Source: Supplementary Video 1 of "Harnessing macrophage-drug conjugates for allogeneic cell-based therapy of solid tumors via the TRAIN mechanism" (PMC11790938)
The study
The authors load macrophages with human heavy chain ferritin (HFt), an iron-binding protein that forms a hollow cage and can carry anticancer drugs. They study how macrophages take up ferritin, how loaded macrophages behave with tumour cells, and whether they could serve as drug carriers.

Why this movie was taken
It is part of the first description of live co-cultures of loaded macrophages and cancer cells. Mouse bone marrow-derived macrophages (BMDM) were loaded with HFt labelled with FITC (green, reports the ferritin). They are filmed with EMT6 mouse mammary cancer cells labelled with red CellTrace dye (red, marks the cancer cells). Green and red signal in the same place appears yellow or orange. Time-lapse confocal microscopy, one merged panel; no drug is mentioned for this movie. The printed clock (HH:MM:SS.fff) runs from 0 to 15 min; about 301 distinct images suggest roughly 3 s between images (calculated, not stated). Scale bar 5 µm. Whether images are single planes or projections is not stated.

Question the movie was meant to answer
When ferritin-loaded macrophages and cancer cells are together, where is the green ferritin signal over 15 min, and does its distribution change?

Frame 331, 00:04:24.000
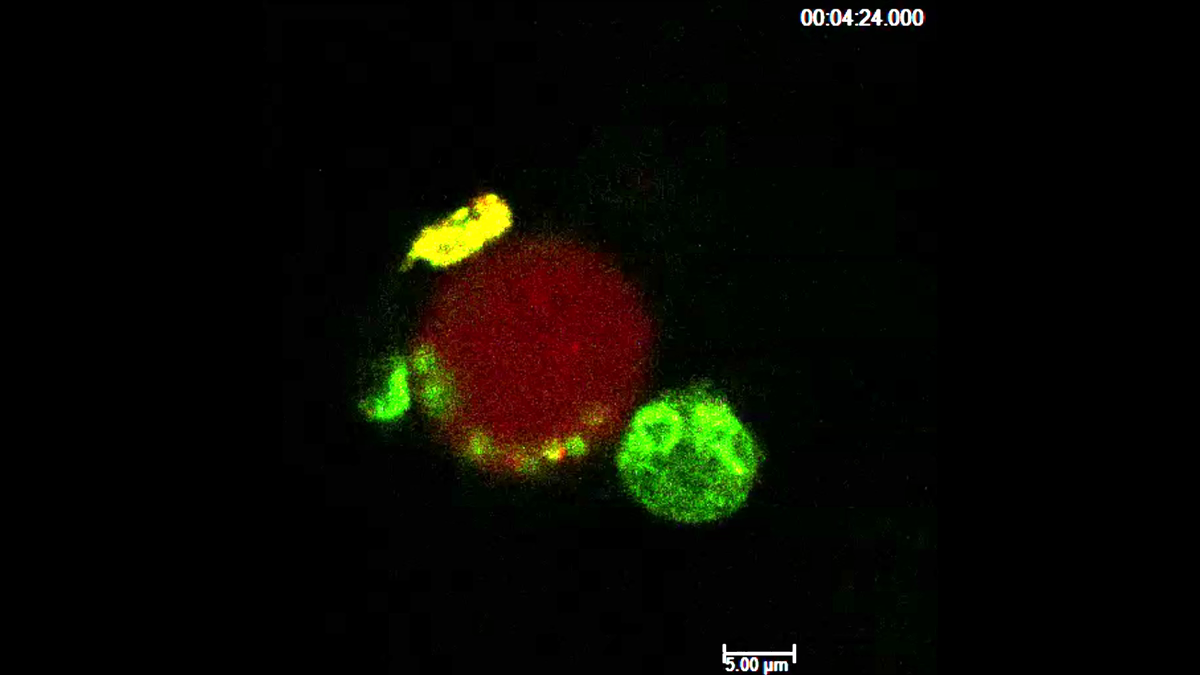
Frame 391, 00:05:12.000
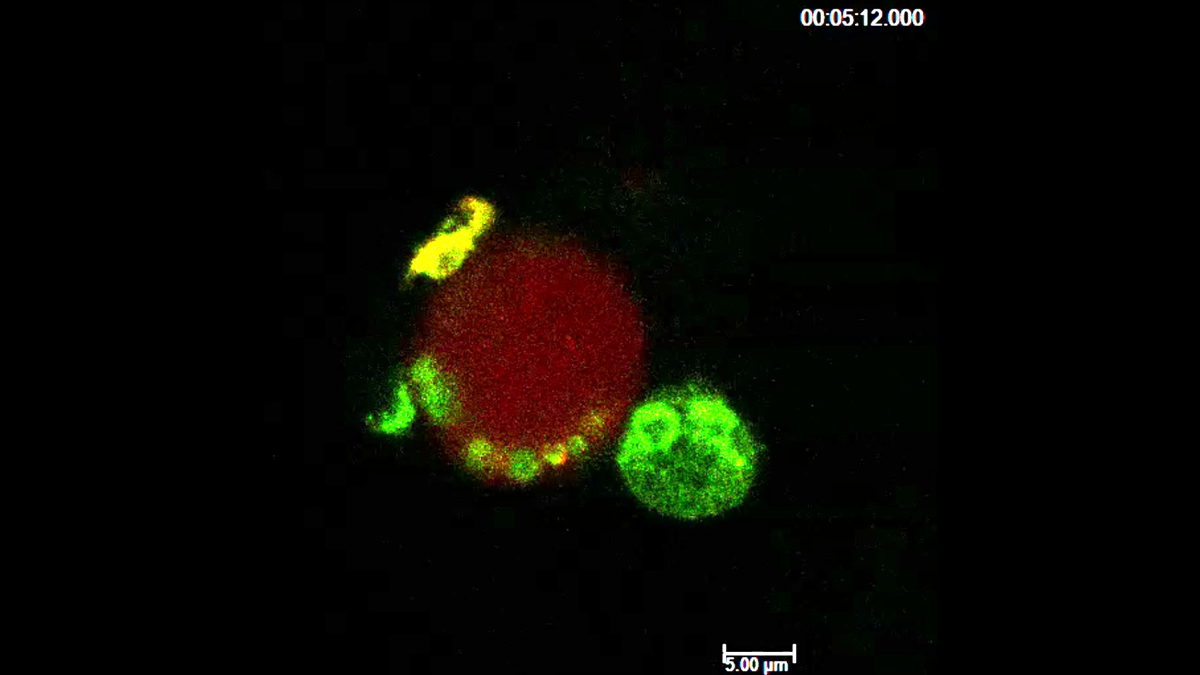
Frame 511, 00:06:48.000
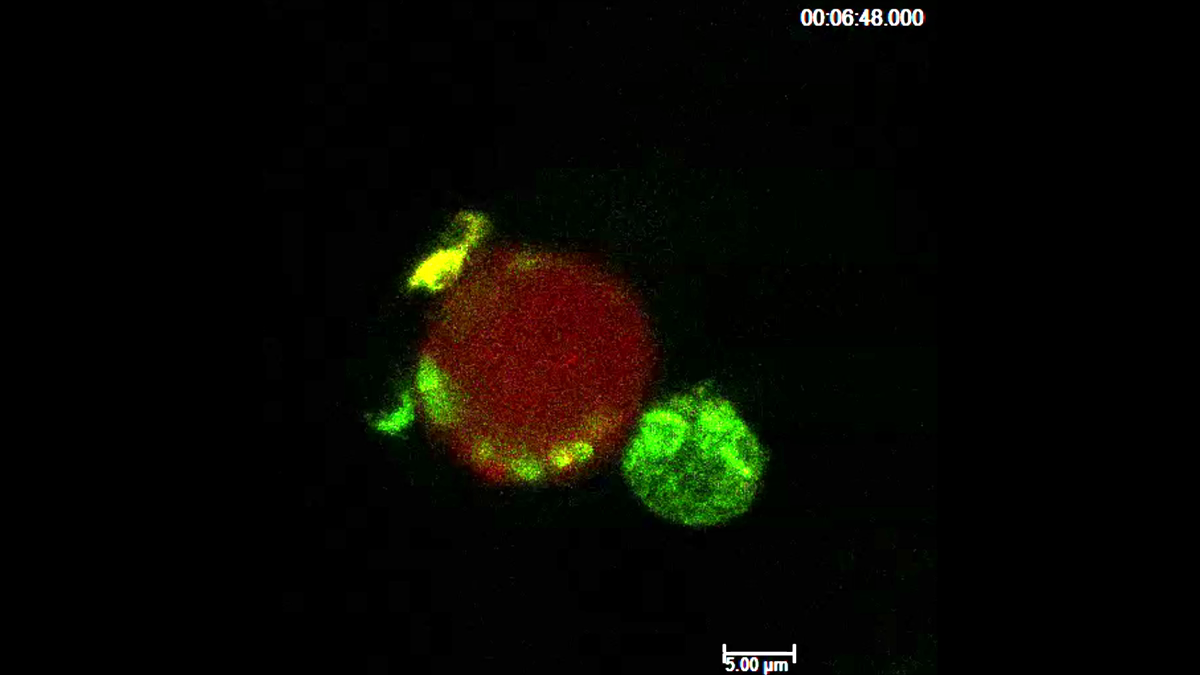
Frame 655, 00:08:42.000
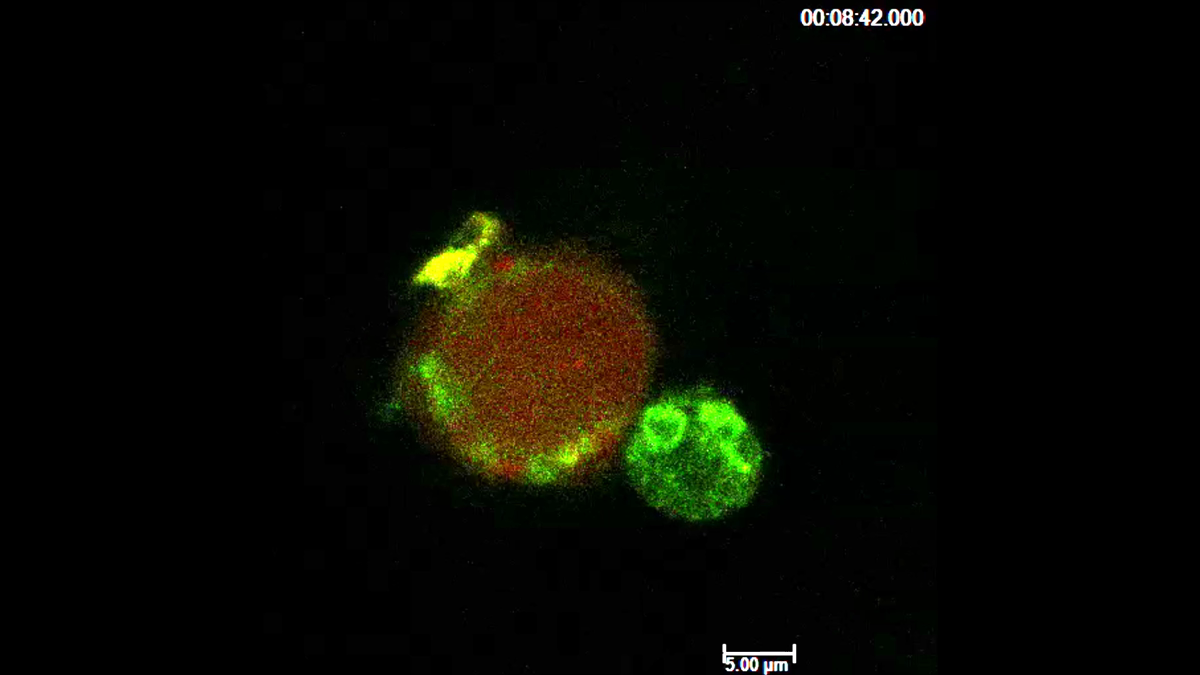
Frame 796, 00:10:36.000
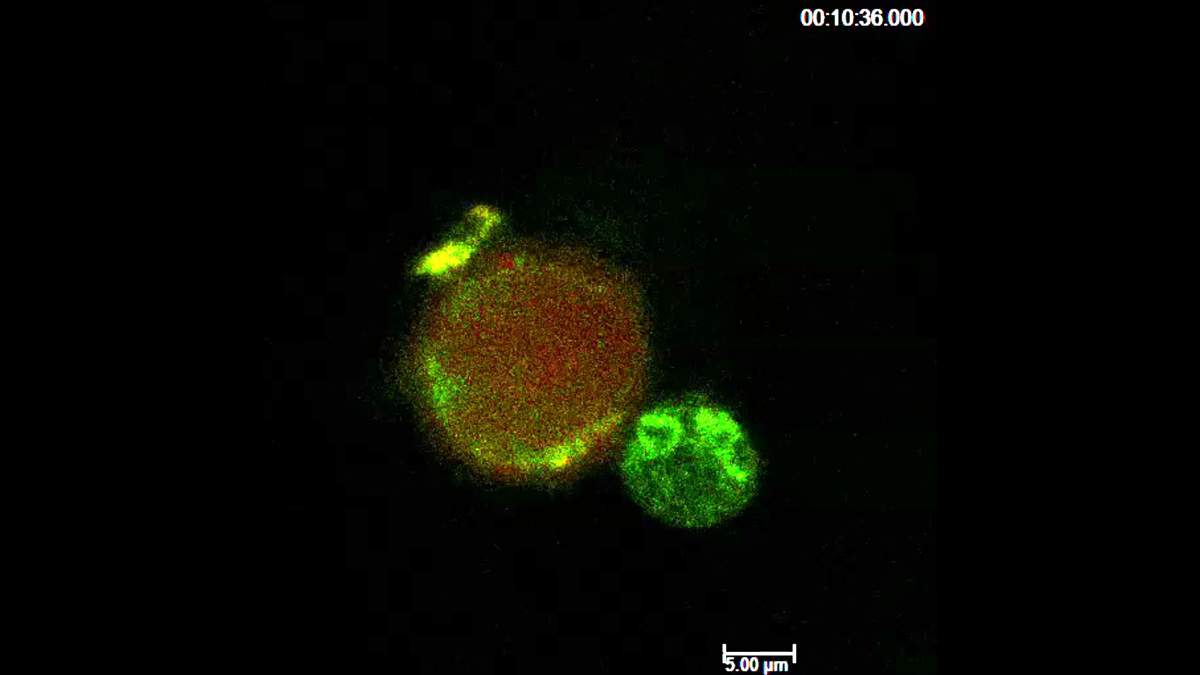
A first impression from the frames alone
Abrupt cell-wide ferritin-channel rise in the cancer cell, minutes after peripheral compartments have levelled off. Seen: the EMT6 periphery gains spots up to about 05:12. The interior stays low until about 07:40, then becomes strongly mixed within about 40-50 s while CellTrace holds and the surroundings stay dark. The peripheral compartments blur at the same time but persist. Established: FITC is quenched in acidic compartments and brightens at neutral pH, and light can rupture dye-loaded endosomes. Inference: this looks like a threshold event (endosomal leak of ferritin or freed FITC, or a permeability change in the tumour membrane) rather than steady uptake. The signal rises while the same scanning should bleach FITC. Roughly 150 or more scans precede it, so photodamage-triggered release or autofluorescence is a serious alternative.

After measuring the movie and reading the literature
Green signal suddenly floods one cancer cell
In one filmed cancer cell touching ferritin-loaded macrophages, green spots gathered at the edge, the whole cell slowly turned green, and then green jumped everywhere within about 25 seconds; leaking spots, possibly caused by the imaging light, are a likely but untested reason.

No control without loaded ferritin, no damage reporter and no sparsely scanned repeat exists among these movies, so what follows is one cell's behaviour and an inferred cause.

A cancer cell handed ferritin by neighbouring macrophages might keep it in vesicles or let it into the cytosol. Here green compartments build up along the rim facing the macrophages and level off by about 5:15. The interior also greens, slowly and then in a step at 7:54, when the rate rises from 7 to 34 grey levels per minute.

The step is real in this one cell. It spans many successive images, reaches every sector within 6 s, and is absent from macrophage, background and focus measures. The first reader's contrast is overstated: the interior had risen since about 1.5 min, hidden by black clipping, and accelerated once already at 7:00. The sharp step appears in none of four other cell tracks, though those films are shorter. Slow diffuse filling is clear in two of three cells seen from a dark start.

What supplies it? Four of four rim spots lose contrast at the step, but much of that is the risen interior being subtracted; raw brightness drops little, in three of four, and contrast was already falling. In one pair of Video 2 cells under the same scan, the spot-rich cell fills and the spot-poor one barely does. Leakage from loaded compartments fits best, at even odds. Against it, rim spots in this plane lose only about a sixth of what the interior gains, so dye must brighten on release or come from elsewhere. pH brightening requires FITC, yet the figure says AF488 and its caption FITC. A shrinking macrophage fragment dims at the same moment. Autofluorescence from light damage remains the main rival. The paper's 24 h images show spots, not flooded cells, which favours an imaging contribution; against it, fluorescein and AF488 conjugates did not photo-release elsewhere.

The source paper reports rapid vesicular transfer. Fig. 5b shows the cell turning orange from 8 min without comment in the passages read. Suppl. Figs 11-13 and Fig. 6 were read only as captions. Sudden endosomal release with spread over seconds is known, including under light. What is left as new is only the macrophage-ferritin setting, plus a caution: whole-cell green here should not be read as transfer rate.

Deciding test: sparse scans, cancer cells alone or with unloaded macrophages, and a galectin damage reporter.

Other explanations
1. Autofluorescence rise in a photodamaged cancer cell: about 22%. For: long scanning, whole-cell signal, no unloaded control, added light not spectrally identified, rim budget does not close. Against: the two cells scanned together in Video 2 differ about fivefold, though they also differ in red dye (40 v 25-28); a near-uniform signal including the nuclear region is unlike mitochondrial flavin (inference).
2. Direct entry from a macrophage or its fragment through a pore or fusion: about 10%. For: left fragment loses signal from about 475 s (223 to 143 units by 510 s). Against: it had been shrinking since the start, the loss is far below the gain, and no wave from that side is resolved, although a small dye could spread faster than 3 s sampling.
3. Red dye photoconverting to green: about 8%. Against: dose-driven conversion should not kink; core red is steady from about 80 to 600 s while green goes from near 0 to 58; Video 2 upper cell gains 29 green with red 40.3 to 40.7. Possible for the slow part.
4. Gain, focus, codec or splice: about 5%. Macrophage, background and red do not step comparably. Clipping does exaggerate early-late contrast.
5. Permeable tumour membrane admitting dye from medium: about 3%; inside exceeds outside about ninefold.
Remainder: unlisted causes.

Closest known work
Nearest, PMC4685267 (opened): photo-induced escape; FAM signal in endosomal spots brightens (read as pH rise), then falls within seconds as cargo disperses in the cytosol. Same: spots, then dispersion within seconds. Differs: deliberate dye-peptide carrier with RNA cargo; here spots plateau rather than brighten just before.
PMC9968291 (opened): sudden cell-wide siRNA rises after galectin-9-marked vesicle damage, spreading over about 20 s. Same time scale; differs in lipid carrier and in having a damage sensor.
PMC5766568 (opened): TMR and AF555 conjugates photo-release; AF488 does not move and fluorescein bleaches. Evidence against the green label alone being the photosensitiser.
PMC13402336 (opening of abstract only): engineered supercharged ferritin cages for cytosolic delivery.
PMC11790938 (source, passages and figures opened): transfer, without a release step.
LEFT AS NEW: only the setting, macrophage-delivered ferritin, in one cell.

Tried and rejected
Rejected as explanations of the step: gain or offset, refocus, keyframe or splice, swelling, influx from medium. Not supported: inflow wave from one contact; red loss driving green gain. Rejected wording: a flat interior before 7:40. Failed: the step in Videos 2-3; steepest 24 s gain over median is 16 in Video 1 and about 2.5-7 in the four other tracks. A second version of that measure does not separate them: as a fraction of each track's own range Video 1 gives 0.24 and the others 0.21-0.43, because the others have small ranges. Failed: a linear rim-to-interior budget.

